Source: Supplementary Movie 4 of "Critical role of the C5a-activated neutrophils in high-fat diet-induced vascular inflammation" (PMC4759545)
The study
The authors feed mice a high-fat diet or normal chow and use intravital microscopy to film leukocytes in the femoral artery of living, anaesthetised, ventilated animals, asking whether and how diet affects inflammation of a large artery.

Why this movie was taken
It belongs to a diet time course (1, 2, 4 and 8 weeks). This is a male wild-type C57BL/6 mouse fed normal chow for 2 weeks, the control for the high-fat-diet movie at the same time point. Rhodamine 6G, a fluorescent dye injected into the femoral vein, makes leukocytes visible; it can stain other cells too. Single greyscale panel, 20x water-immersion objective, left femoral artery at the level of the epigastric branch. The methods state 1 min recordings at 5 frames per second; this file has 60 frames, so its real frame interval is uncertain. No clock, label or scale bar is visible in the frames.

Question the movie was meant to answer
Are there leukocytes rolling along or adhering to the artery's inner surface in a mouse on normal chow at 2 weeks, and if so how many?

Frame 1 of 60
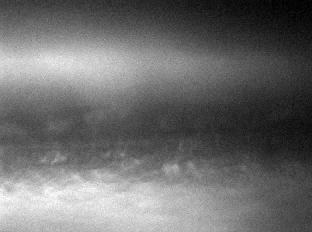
The femoral artery carries fast, pulsing blood inside a muscular wall lined by endothelium, and in this chow-fed control that lining is expected to be quiescent. Rhodamine 6G accumulates in energised mitochondria, so it marks leukocytes but can also stain platelets, endothelium and other wall cells, while red cells, lacking mitochondria, stay largely unstained. In other vessels, an inflamed endothelium displays P- and E-selectin, which let leukocytes tether and roll, and then ICAM-1 and VCAM-1, which hold them through activated integrins. High arterial shear and low expression of these molecules normally make such capture rare. The movie tests whether any leukocytes roll or adhere after 2 weeks of chow, giving the baseline for the high-fat diet.

At this moment the artery shows no distinct, rounded leukocyte that I can confidently place on its inner surface. The darker band is probably the blood-filled lumen, flanked by diffusely stained wall and surrounding tissue. Irregular stained patches lie along one margin, with fainter ones within the band; they could be wall or perivascular cells, or adherent leukocytes slightly out of focus. One frame cannot separate these: rolling cells should travel along the wall, while adherent leukocytes and wall cells would both stay put, moving only with the pulse.

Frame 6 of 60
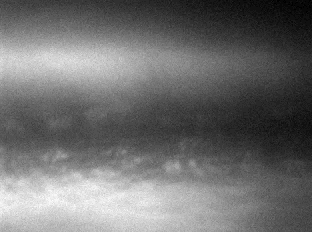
The artery wall is being rocked back and forth while its cells keep their places, and no leukocyte visibly rolls along it. The stained patches beside the lumen shift by a small amount together, return near their starting position around frame 4, then shift again, keeping their spacing. Such shared, reversing motion fits tissue moved by the pulse or the ventilator; the uncertain frame interval means I cannot say which. A rolling cell would instead advance downstream past its neighbours, and none does.

The fainter patches across the dark band also persist and move with the wall, so they are probably attached to, or lie within, wall above or below the focal plane rather than being carried in the blood. Firm adhesion remains possible for any of these patches, but their irregular, clustered shapes fit stained wall or perivascular cells at least as well. Free-flowing leukocytes could cross too fast to be resolved, so their absence here says nothing about circulating numbers.

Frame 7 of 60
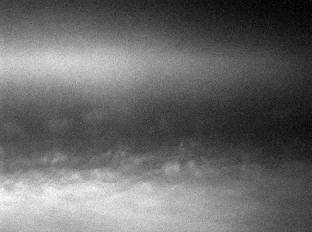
The artery wall has moved slightly again, with no sign that any leukocyte has been captured or has started to roll. The stained patches beside the lumen shift together by a small fraction of their own width and keep their order and spacing, as attached cells would.

The tissue along this margin also looks crisper, with finer, elongated texture, while the opposite wall stays diffuse. The near margin has probably moved closer to the focal plane, as a pulse or breath could do by lifting or tilting the vessel, so the sharper look need not mean new staining or new cells. One patch now appears rounder and more compact, closer to the outline of a leukocyte. It was already there in the previous frame, though, so it is not a new arrival, and an adherent leukocyte or a stained wall cell would both fit.

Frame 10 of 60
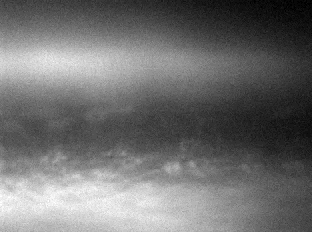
The artery's lining still captures no visible leukocyte: over these frames every stained patch beside the lumen keeps its place and its neighbours, and none advances downstream. The cells here are held in or on the wall, so what changes is mainly how sharply they are seen. The elongated texture along this margin softens again while the patches stay put, which supports the earlier reading that the wall moves in and out of focus with the pulse or ventilator.

The patch that had looked rounded now resolves into at least two small, closely spaced parts, so its leukocyte-like outline in frame 7 was not a stable feature. It could be two adjoining cells, or one cell with unevenly distributed dye, since rhodamine 6G follows mitochondria. Staying still fits firm adhesion as well as a resident wall cell, so I would count no rolling cells so far and leave the adherent count open.

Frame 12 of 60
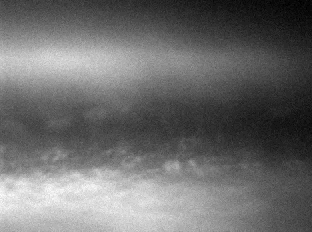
The artery wall is nudged sideways again, and its lining still recruits no visible leukocyte. By frame 12 the stained patches beside the lumen have moved slightly across the vessel, toward the blood-filled band, with almost no travel along it. That direction matters, because blood flow pushes a rolling cell along the vessel axis, whereas pulse or ventilation can displace the wall and everything attached to it. The faint patches across the lumen persist too, which again fits attachment to the wall rather than carriage in the blood.

The paired patch blurs into a more single-looking shape in frame 11, then shows its two parts again in frame 12. Its outline therefore probably depends on focus, and roundness in one frame is weak evidence for a leukocyte. Persistence over so few frames still cannot separate a firmly adherent leukocyte from a stained wall cell.

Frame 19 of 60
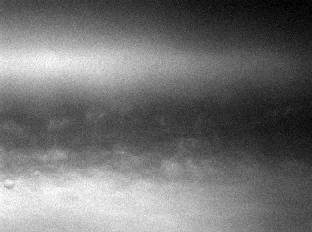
A leukocyte may be rolling briefly along the artery's lining, the first candidate in this chow-fed animal. At frame 16 a compact, rhodamine-bright cell lies at the lumen edge, well beyond the paired patch. By frame 17 it has moved along the vessel by about its own length while the wall patches keep their places, and at frame 18 it is lost. Blood-borne cells in a large artery should cross far faster, so brief selectin contacts probably held it back. With only two sightings, a platelet clump also fits, and I would call it a possible roller.

The near wall is also moving in depth. Its patches are fairly crisp through frame 17 and blur in place at 18 and 19, while the faint patches across the dark band sharpen. The faint patches are therefore probably attached to wall at another depth, and the moving cell may have been lost through focus. A small body with a dark rim becomes clear in the bright outer tissue as focus changes; it stays put and suggests a droplet or particle more than a leukocyte. A tiny faint spot inside the band in frame 19 could be a wall cell, a platelet or a passing leukocyte.

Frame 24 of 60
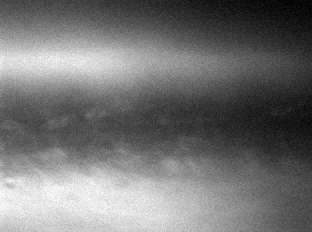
No further leukocyte moves visibly along the artery's lining through frame 24, and the possible roller of frames 16 and 17 does not reappear. The three faint patches across the blood-filled band and the larger patches beside it keep their order and spacing, so each is held in or on the wall. The tiny spot in the band that I left open at frame 19 remains faintly detectable at nearly the same place. It is therefore probably an attached cell or a bit of stained wall rather than a leukocyte passing in the blood.

The rimmed body in the tissue outside the lumen is crisp in frames 19 and 21, softer in 20 and 22, then clearer again in 23. It stays in place, so the tissue is probably moving repeatedly in depth under the pulse or ventilator; sparse sampling could disguise the true rhythm. One marginal patch softens and looks broader and rounder, which more likely reflects focus than a cell spreading. No rolling is seen in these frames, and adhesion remains unresolved.

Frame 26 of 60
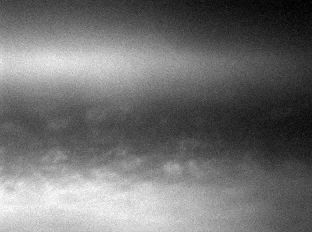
The artery again moves through the focal plane and is carried sideways as a whole, and its lining gains no rolling or newly arrested leukocyte. The marginal patch that looked broad and rounded at frame 24 regains its lobed texture by frame 26, supporting a focus change over a cell spreading and retracting. The rimmed body in the outer tissue is sharpest at frame 25 and blurs at 26, when several marginal patches are crisper, so it probably lies at a different depth from them.

The marginal patches move outward from the lumen by about a third of the paired patch's smaller neighbour's length, keeping their order, with little travel along the vessel. The opposite wall moves in the same direction by a somewhat smaller amount. Shared movement fits pulse- or ventilator-driven displacement of the vessel; the blurred edges do not allow a small change in diameter to be excluded. The faint patches across the band persist and soften. All these cells behave as attached; whether any is an adherent leukocyte remains open.

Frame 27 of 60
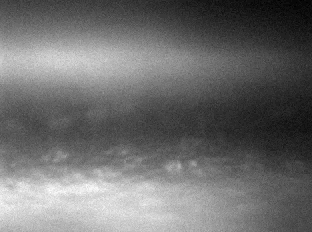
The artery is carried sideways as a whole and its near wall comes back into focus, with no leukocyte rolling or newly arrested. The marginal patches move slightly back toward the lumen, while the opposite wall moves a little away from it, so both sides again shift in the same direction. That fits pulse- or ventilator-driven displacement of the whole vessel better than a change in calibre.

The near-margin cells sharpen: the paired patch shows its parts more clearly, and its smaller neighbour looks like a compact spot. That neighbour was already there as a blur at frame 26, so it has not just been captured from the blood. Its compact shape would suit a small adherent leukocyte or platelets, but also a stained wall cell. The faint patches across the band persist, again as attached cells would.

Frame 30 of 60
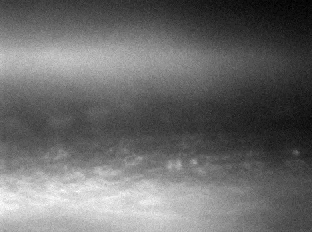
A leukocyte is probably rolling along the artery's lining, a stronger candidate than the brief one at frames 16 and 17. A compact, rhodamine-stained cell enters at frame 28 beside the lumen and travels along the vessel axis through frame 30, by roughly its own length per frame. It follows the same line and direction as the earlier candidate. The paired patch and its small neighbour barely move along the vessel, so pulse or breathing cannot account for this travel as it did for the wall's shifts.

Freely carried cells in a large artery should cross far faster, so this cell is probably held back by brief adhesive contacts. In other vessels, selectins binding PSGL-1 form and break such bonds under flow, letting a cell roll without arresting. A platelet or small aggregate is a weaker alternative, and the uncertain frame interval prevents a speed. The count is now one probable roller and one possible; so few cells fit occasional baseline contact and do not show an inflamed wall.

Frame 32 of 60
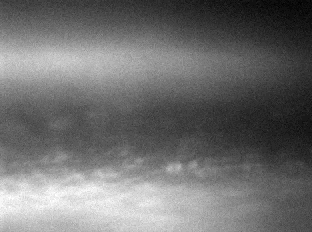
The probable rolling leukocyte continues along the artery's lining and then fades. At frame 31 it has advanced about one cell length in the same direction as before, while the paired patch and its small neighbour barely move along the vessel. This fourth consecutive sighting strengthens rolling over tissue motion, with brief, probably selectin-mediated contacts still the likeliest brake.

At frame 32 a faint remnant lies where the cell's next step should have put it, with only about a quarter of its earlier brightness. A cell torn free into fast arterial blood should not keep its pace and line, so it is probably still moving along the wall while leaving focus, or just beginning to lift away. The near wall shifts outward in the same frame, although the two parts of the paired patch remain discernible. Nothing shows the cell arresting. The attached patches hold their places, so the count stays at one probable and one possible roller, with adhesion unresolved.

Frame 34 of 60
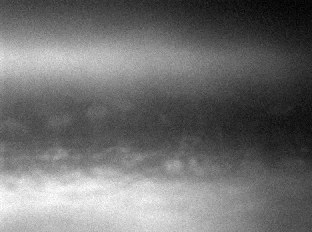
A second leukocyte is probably rolling along the artery's lining. At frame 33 a fainter compact cell lies at the edge of the view, almost on the line the previous roller took, and by frame 34 it has moved in the same direction by a little less than its own length. The paired patch does not make this step along the vessel, so tissue motion does not explain it. A cell this faint could also be a platelet clump or lie slightly out of focus. The first roller can no longer be followed at frame 33; its fading along its path fits loss from focus or lift-off, and its exit was not seen.

By frame 34 the near-margin cells soften while the faint patches across the blood-filled band become more distinct and rounded. They keep their earlier places, so they are probably attached to wall at another depth, either as stained wall cells or as firmly adherent leukocytes. Both walls shift slightly in the same direction, again fitting whole-vessel displacement by pulse or breathing.

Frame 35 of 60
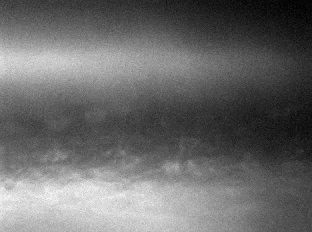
The second, fainter cell keeps moving along the artery's lining, advancing again in the same direction by roughly half its length. Its steps are shorter than those of the first probable roller. Cells carried freely side by side in the blood should keep a similar, much faster pace, so unequal slow steps fit cells held back by their own adhesive contacts.

The artery itself is displaced and moves in depth: the opposite wall, the faint patches across the band and the marginal cells all shift together, mostly across the vessel, as pulse or breathing would move them. The faint patches that had become rounded at frame 34 spread back into dim blurs in place, so that roundness was mostly a matter of focus and is weak evidence for adherent leukocytes. The rimmed body in the outer tissue sharpens, again placing it at a different depth. A thin strand beside the paired patch stands out more; it forms one side of an angular outline already present in earlier frames, so it is fixed wall structure and not a newly extended process.

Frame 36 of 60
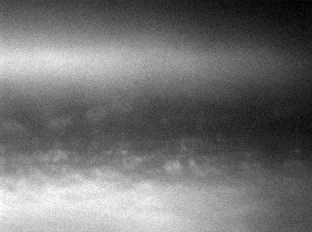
The second probable roller is clearer now and has taken another short step along the artery's lining, well beyond the paired patch. With four consecutive sightings in the same direction, while the pair and its small neighbour barely travel along the vessel, rolling is better supported than tissue motion. The cell is still smaller and dimmer than the first roller, so a platelet clump cannot be excluded.

The faint patches across the blood-filled band become more distinct than at frame 35, while the rimmed body in the outer tissue fades. This reverses the previous step, so these structures have probably come and gone from focus as pulse or breathing moved the vessel, without gaining dye or being newly captured. The angular structure near the pair's neighbour shows an outline around a dimmer interior, in the same place as before. Rhodamine 6G in cytoplasm around an unstained nucleus, or along cell borders, could give that pattern, so a resident wall cell is likelier than a new arrest.

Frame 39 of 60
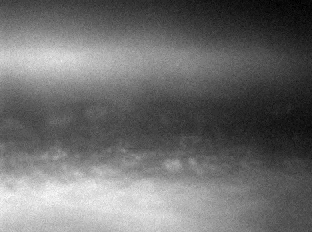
The second probable roller advances through frames 37 and 38 and is lost at 39. Since frame 33 it has covered about four of its own lengths without arresting, averaging little more than half the first roller's step per frame, while the pair has barely moved along the vessel. Such slow, uneven travel fits a leukocyte whose bonds with the lining keep forming and breaking, though a platelet clump could also roll. It dims at frame 38 before vanishing, on about the same stretch of wall where the earlier movers were lost. The lining may leave the focal plane there, so a disappearance is not good evidence of detachment.

At frame 39 the vessel is displaced slightly sideways as a whole, carrying both walls and the faint patches together. The angular structure stays beside the lumen, as attached cells would. The count is now two probable rollers and one possible, with adhesion unresolved.

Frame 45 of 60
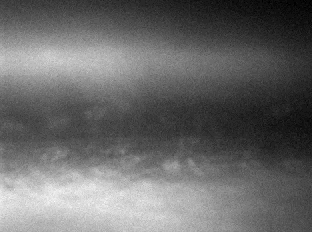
The artery's lining shows no further moving leukocyte through frame 45: every patch I can follow holds its place along the vessel, and none of the earlier movers reappears. Gaps like this fit a lining that captures leukocytes only occasionally, although cells passing out of focus or too fast to resolve would be missed.

The wall keeps moving in depth. The near-wall texture stays fairly crisp from frames 40 to 43, softens at 44 and begins to recover at 45. One faint patch across the blood-filled band is more distinct at 42 and blurs by 43, again in place. The angular structure still sits beside the lumen with its dim interior, so it is attached. It is about three times as long as the rolling cells, which favours a wall cell over an adherent leukocyte. The paired patch's neighbour has an elongated tail in several frames, so a stained wall cell gains weight there too. The count stays at two probable rollers, with adhesion unresolved.

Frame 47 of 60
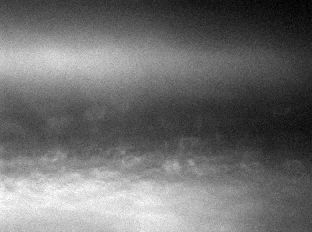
The artery wall comes back into focus on its near side, and its lining shows no rolling or newly arrested leukocyte. The fine outer-tissue texture sharpens through frames 46 and 47 while the marginal patches keep their places along the vessel, as attached cells would under pulse or breathing.

The angular structure beside the lumen is clear again as a thin outline around a dim interior, with the strand running from its edge toward the paired patch and its neighbour. Outline and strand occupy the same place as in earlier frames, so they are probably parts of one fixed wall structure that drifts in and out of focus. Rhodamine 6G in cytoplasm around an unstained nucleus, or along cell borders, could give such an outline, and its size and angular shape fit a resident wall cell better than an adherent leukocyte. The neighbour looks compact again, its tail fainter, so its shape also depends on focus. The count stays at two probable rollers.

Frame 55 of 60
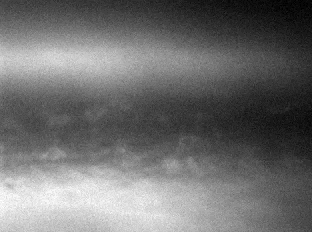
Another cell probably touches the artery's lining briefly. At frame 49 a faint, elongated cell appears at the lumen edge, on the same line as the earlier movers. By frame 50 it has advanced in the same direction by about one cell length, becoming broader and dimmer, and at 51 it is lost. The near wall softens at frame 50, so the cell may have left focus without detaching. With two sightings it is only a possible roller. The count is now two probable and two possible.

The marginal patches, including the pair and its neighbour, make almost no progress along the vessel. By frame 55 they have drifted slightly toward the lumen while the opposite wall has shifted the same way, again fitting whole-vessel displacement. The rimmed body returns to focus, clearest around frames 51 to 54, so the tissue has also moved in depth. One marginal patch, well away from the pair, looks like an arch around a dimmer centre at 51 and 54, then a lobed cluster at 55. It is about three times as long as the rolling cells and stays put, which fits one or more attached wall cells seen at changing focus.

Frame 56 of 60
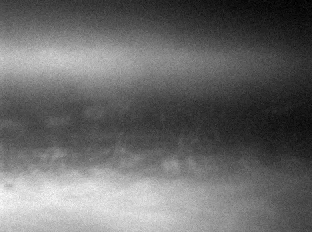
The artery has moved slightly in depth again, and its lining shows no new rolling or arrested leukocyte. The lobed marginal cluster dims and loses definition while keeping its place beside the lumen, and the angular structure near the pair's neighbour becomes fainter. The rimmed body in the outer tissue also softens. Several attached structures fading together in one frame fits the pulse or breathing shifting them out of focus better than cells detaching one by one.

The faint patches across the blood-filled band keep their order, as expected if they lie on wall at another depth. A faint streak farther along the band dims too, but it has lain in the same place in many earlier frames, so it is an attached patch and not a passing cell. The paired patch holds its position but looks more like a single round cell, as it has before, so this is not evidence of a new leukocyte. The count stays at two probable and two possible rollers, with adhesion unresolved.

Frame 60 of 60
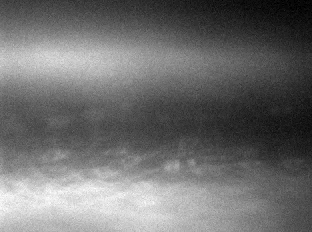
The artery's lining ends the movie without another visible rolling or newly arrested leukocyte. The near wall comes back into focus from frame 57, so the pair shows its two parts again, its neighbour turns compact and the angular structure reappears, all in their old places. The lobed cluster regains detail too, supporting the reading that these attached cells faded at frame 56 through focus. Faint patches farther along the margin also become clearer but do not travel, so they are probably attached as well. The patches across the blood-filled band dim at frame 58 and partly recover in place.

Over the whole movie I count two probable rollers and two briefer, possible ones, all moving the same way, which fits a mostly quiescent endothelium with occasional selectin-type capture. Several patches persist from beginning to end. The angular structure, the lobed cluster and the patches across the band are two to three times as long as the rolling cells and fit stained wall cells. The pair's two parts and its neighbour are nearer leukocyte size and could be firmly adherent cells. A leukocyte-specific marker would be needed to count them.

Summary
Leukocytes leave fast arterial blood only if the endothelium catches them. In other vessels, selectins let them tether and roll, and integrins binding ICAM-1 and VCAM-1 then arrest them. In this chow-fed artery such capture was occasional and brief. Four compact cells moved along the lumen edge, all in the same direction and on nearly the same line, while attached neighbours barely moved lengthwise. One was seen at frames 16 and 17. The clearest entered at frame 28, advanced about one cell length per frame and faded along its path at 32. A dimmer, slower one was followed from frame 33 to 38, over about four of its own lengths. The last was seen at 49 and 50. None arrested in view. The persistent patches shifted, faded and returned in place throughout, as attached cells would when pulse or breathing moves the vessel across and through the focal plane.

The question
The movie answers partly. For rolling, I count two probable leukocytes (frames 28 to 32 and 33 to 38) and two weaker possibilities (16 to 17 and 49 to 50), so visible interaction is infrequent but not absent. The companion high-fat movie at 2 weeks shows many compact cells moving at similar steps per frame and a bright one staying in place, so the contrast is in number, though one mouse each cannot establish a diet effect. Earlier femoral-artery work likewise found fewer rolling and adherent leukocytes on normal chow than on a high-fat, high-fructose diet (PMC4732655). For adhesion, the movie gives no reliable number. That work counted cells still for at least 3 s. The paired patch and its neighbour persist throughout and their parts are about leukocyte size, so they could qualify, but stained wall cells remain possible. No new arrest was seen. The opposite wall is out of focus, and the uncertain frame interval prevents a rate.

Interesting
First, the two probable rollers moved at different paces, the second at little more than half the first's, and neither arrested. Slow, unequal travel suggests individual adhesive contacts and not free flow. A lining with a little selectin but too little chemokine or integrin ligand could do this; so could surgery, which induces P-selectin-dependent rolling in mouse cremaster venules (PMC3102115). I am fairly confident of rolling and unsure of the cause. P-selectin or PSGL-1 blockade, with Ly6G and platelet labels at a known frame rate, would test it.

Second, all four movers share a track about one cell wide and are lost near the same stretch of wall. The focal plane may cut the curved lining along that line and leave it there, so rolling elsewhere could be missed and disappearance need not mean detachment. A small vessel in the wall could also channel cells this way. I cannot separate these; optical sectioning with a CD31 label would.

Third, both walls shift together across the vessel in every large step, by similar amounts, suggesting displacement more than distension. I am confident of the shared movement but not its driver. Recording ECG and ventilator signals, with a brief ventilator pause, would separate pulse from breathing and allow true distension to be measured.

